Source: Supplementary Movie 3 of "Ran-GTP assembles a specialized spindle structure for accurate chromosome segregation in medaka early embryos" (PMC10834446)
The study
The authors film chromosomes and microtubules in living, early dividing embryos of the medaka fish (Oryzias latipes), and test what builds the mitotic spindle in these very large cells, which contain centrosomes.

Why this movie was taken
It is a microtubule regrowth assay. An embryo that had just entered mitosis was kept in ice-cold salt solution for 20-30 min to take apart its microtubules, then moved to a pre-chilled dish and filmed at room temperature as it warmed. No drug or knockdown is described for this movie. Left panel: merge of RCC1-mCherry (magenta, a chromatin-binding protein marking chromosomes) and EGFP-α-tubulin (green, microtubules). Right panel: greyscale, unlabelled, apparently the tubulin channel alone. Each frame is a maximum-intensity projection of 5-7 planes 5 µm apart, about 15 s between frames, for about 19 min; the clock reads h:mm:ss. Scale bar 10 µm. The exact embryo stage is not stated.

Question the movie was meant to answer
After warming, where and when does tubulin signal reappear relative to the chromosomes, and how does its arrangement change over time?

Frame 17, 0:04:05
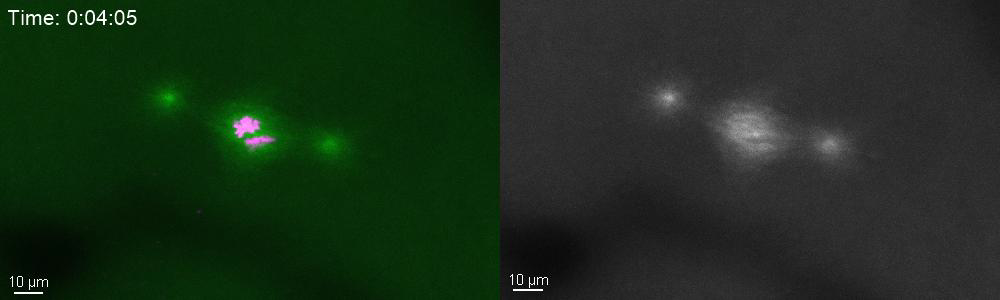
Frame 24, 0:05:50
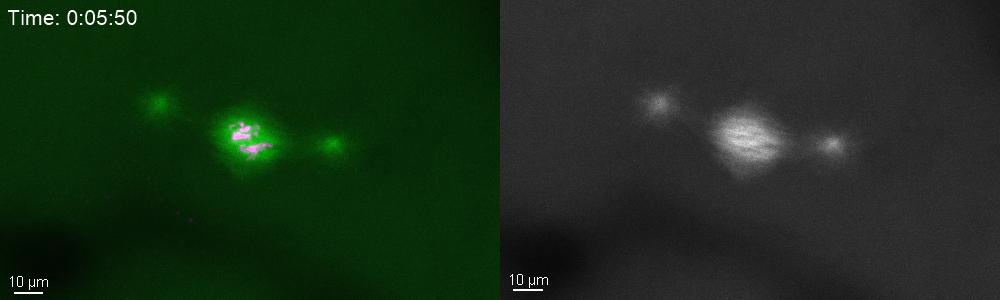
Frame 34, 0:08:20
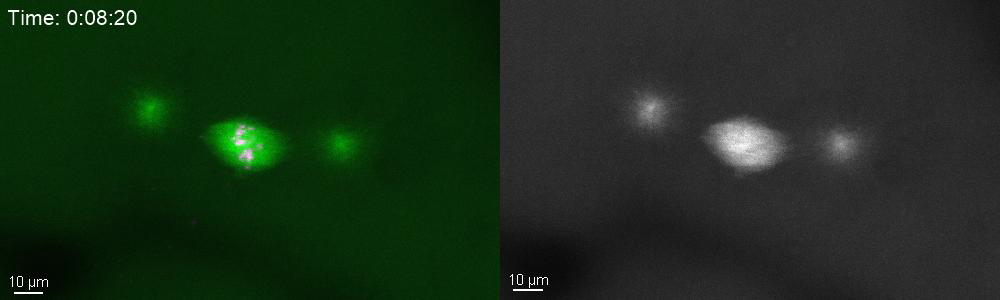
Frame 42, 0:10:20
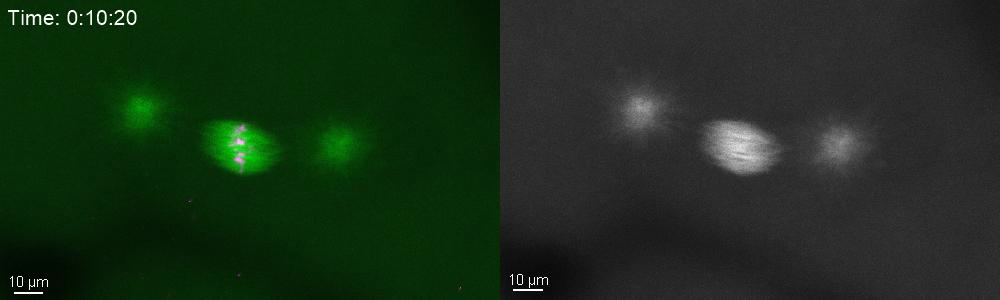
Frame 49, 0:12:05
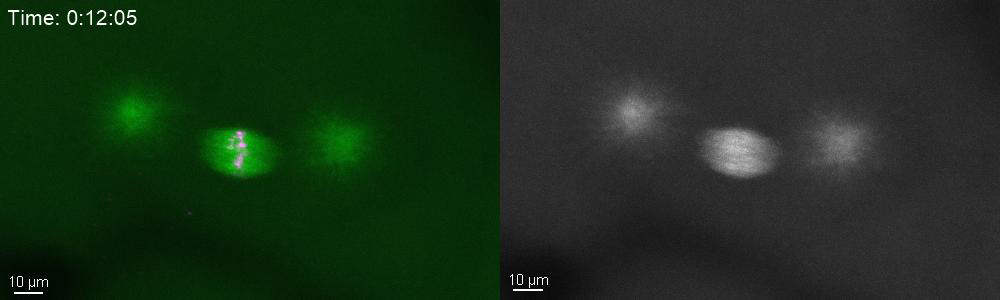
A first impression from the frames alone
A complete bipolar spindle forms, aligns chromosomes and starts anaphase with its ends far from both centrosomes. Seen: a fibrous mass around the RCC1-marked chromosomes orders into a spindle about 28 µm long while dim gaps of about 20 µm persist at both ends, and the chromatids then separate on it. In typical somatic cells centrosomes sit at the spindle poles. Inference: this embryonic spindle can organise its poles as acentrosomal oocyte spindles do although active centrosomes are present. Cold treatment may exaggerate the gap, since the background movie of untreated embryos shows stronger links.

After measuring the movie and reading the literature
Rewarmed spindle divides well away from its centrosomes
In the one rewarmed one-cell fish embryo filmed, a two-ended spindle rebuilt around the chromosomes and began separating them at normal speed, while both centrosomes sat roughly 20-25 µm beyond its ends with very little microtubule signal between, a stronger form of a gap the authors already describe in untreated embryos.

The tests that would show independence from centrosomes (ablation, Ran inhibition, pole markers, replicate regrowth embryos) are missing and cannot be run on these files. What follows is 1 embryo of 1.

The first reader's description holds. A fibrous mass grows around the chromosomes and orders into a two-ended spindle whose length hardly changes from frame 18 to frame 54, while the centrosomes move from about 57 to 75 µm apart. The dim stretch at each end therefore widens, reaching about 25-29 µm by a brightness contour, or about 20 µm by the paper's profile-minimum rule. Chromosomes align by about frame 50-54 and separate from frame 58 at about 4.5 µm/min per side, close to the published 3-4.

The gap is real: the same measure finds links at frames 12-15 that fade by frame 36. Its lowest point is about 4% of the spindle peak, against a median 36% over 16 untreated spindle measurements. One comparison cuts this down: the only untreated one-cell spindle has 10-20%, and faint threads remain here. "Dim" is right; "unconnected" is not shown.

My first comparison of lengths also failed. By one rule for both, the regrown spindle is 34-38 µm and the untreated one-cell spindle 44.8 µm, so it is modestly shorter and not half-sized. Elongation in anaphase is unsure.

The interpretation is partly supported. The paper's nocodazole spindles form and segregate without robust asters, and cells with centrosomes but no chromosomes make no spindle, which fits chromatin-driven assembly. But in this movie asters reach the chromosomes first, both ends are linked during assembly, and the division axis ends within about a degree of the centrosome axis. Centrosomes may have set bipolarity or orientation before contact faded. The authors give the same caution about nucleation. The movie shows a spindle kept up, and anaphase begun, with weak end links; it does not show assembly without centrosomes. Cause and molecules are untested.

The main point is already the authors'. They mark poles apart from centrosomes (Figs. 4, 5), compare the spindle with oocyte spindles, and give the gap its own supplementary section, naming dynein and NuMA. Bovine zygotes show related loose attachment. Left over is only that the later part of this movie, beyond the 300 s of Fig. 4i, shows a wider, dimmer gap and a somewhat shorter spindle. Cold, filming temperature or embryo variation could explain that. Replicate embryos measured by the paper's own rule would settle it.

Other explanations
1) Centrosomes set bipolarity or orientation first, then detach. For: early aster contact, links fading from frame 12, matching anaphase axis. Against: nocodazole spindles become bipolar without robust asters, though small asters remain, and their position and orientation are disturbed, which in fact favours centrosomes orienting the axis. About 0.5 that they contribute; not exclusive of chromatin-driven growth.
2) Links present but unseen. For: 5 µm plane spacing, projection, 8-bit scaling, visible thread at right. Against: the same measure sees links at frames 12-20; both ends dim for many minutes. Dense links 0.05; sparse microtubules 0.8.
3) Extra gap and shorter length are due to cold damage or the cooler filming temperature. For: 1 embryo, no temperature control. Against: normal anaphase speed only. About 0.5 as the reason for the exaggeration.
4) Ordinary embryo-to-embryo or imaging difference. For: stage-matched control n = 1, lower magnification, different laser/display settings; length differs only about 15-25% by the paper's rule. About 0.3.
5) Stage difference: unlikely (0.05), since Fig. 4i labels this embryo one-cell.

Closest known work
Nearest: PMC10834446 (source, opened): same gap and same oocyte comparison in untreated embryos. Left as new: only measurements of one regrowth embryo after 300 s.
PMC8563290 (bovine zygotes, opened by keyword): centrosomes loosely connected to self-assembled spindles, little effect on structure, lost to cytosol if over about 5 µm away. Same principle; differs in species, dual spindles, no cold regrowth.
PMC9671068 (fly syncytial embryo, opened by keyword): ER disruption gives shorter spindles and detached pole MTOCs; different cause.
PMC11833075, PMC4802056 (search abstract only): loss of linker proteins detaches centrosomes from poles.

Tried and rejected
Withdrawn after a check: that the regrown spindle is "about half" normal length. That compared my 30% contour with the paper's profile-minimum rule; like for like it is 34-38 against 44.8 µm. Also withdrawn: that it "must" lengthen in anaphase because chromatids end 35 µm apart, since minimum-rule ends are already 34-38 µm apart. Contours do grow (trough start 29.5 to 39.3 µm, frames 54-66), but fading signal and a flat trough make this unsure, and the paper's untreated poles also rise slightly.
Saturation, total insensitivity and pixel size do not explain the dim gap. Failed or unused: contour fits before a spindle existed, downsampled fits before frame 30, anaphase pairings in Movie 1 frames 25, 35, 45, frame 13. Movie 1 frame 10 is early and strongly linked (0.5), which raises the untreated ratio. The minimum rule is imprecise in the flat regrowth trough.

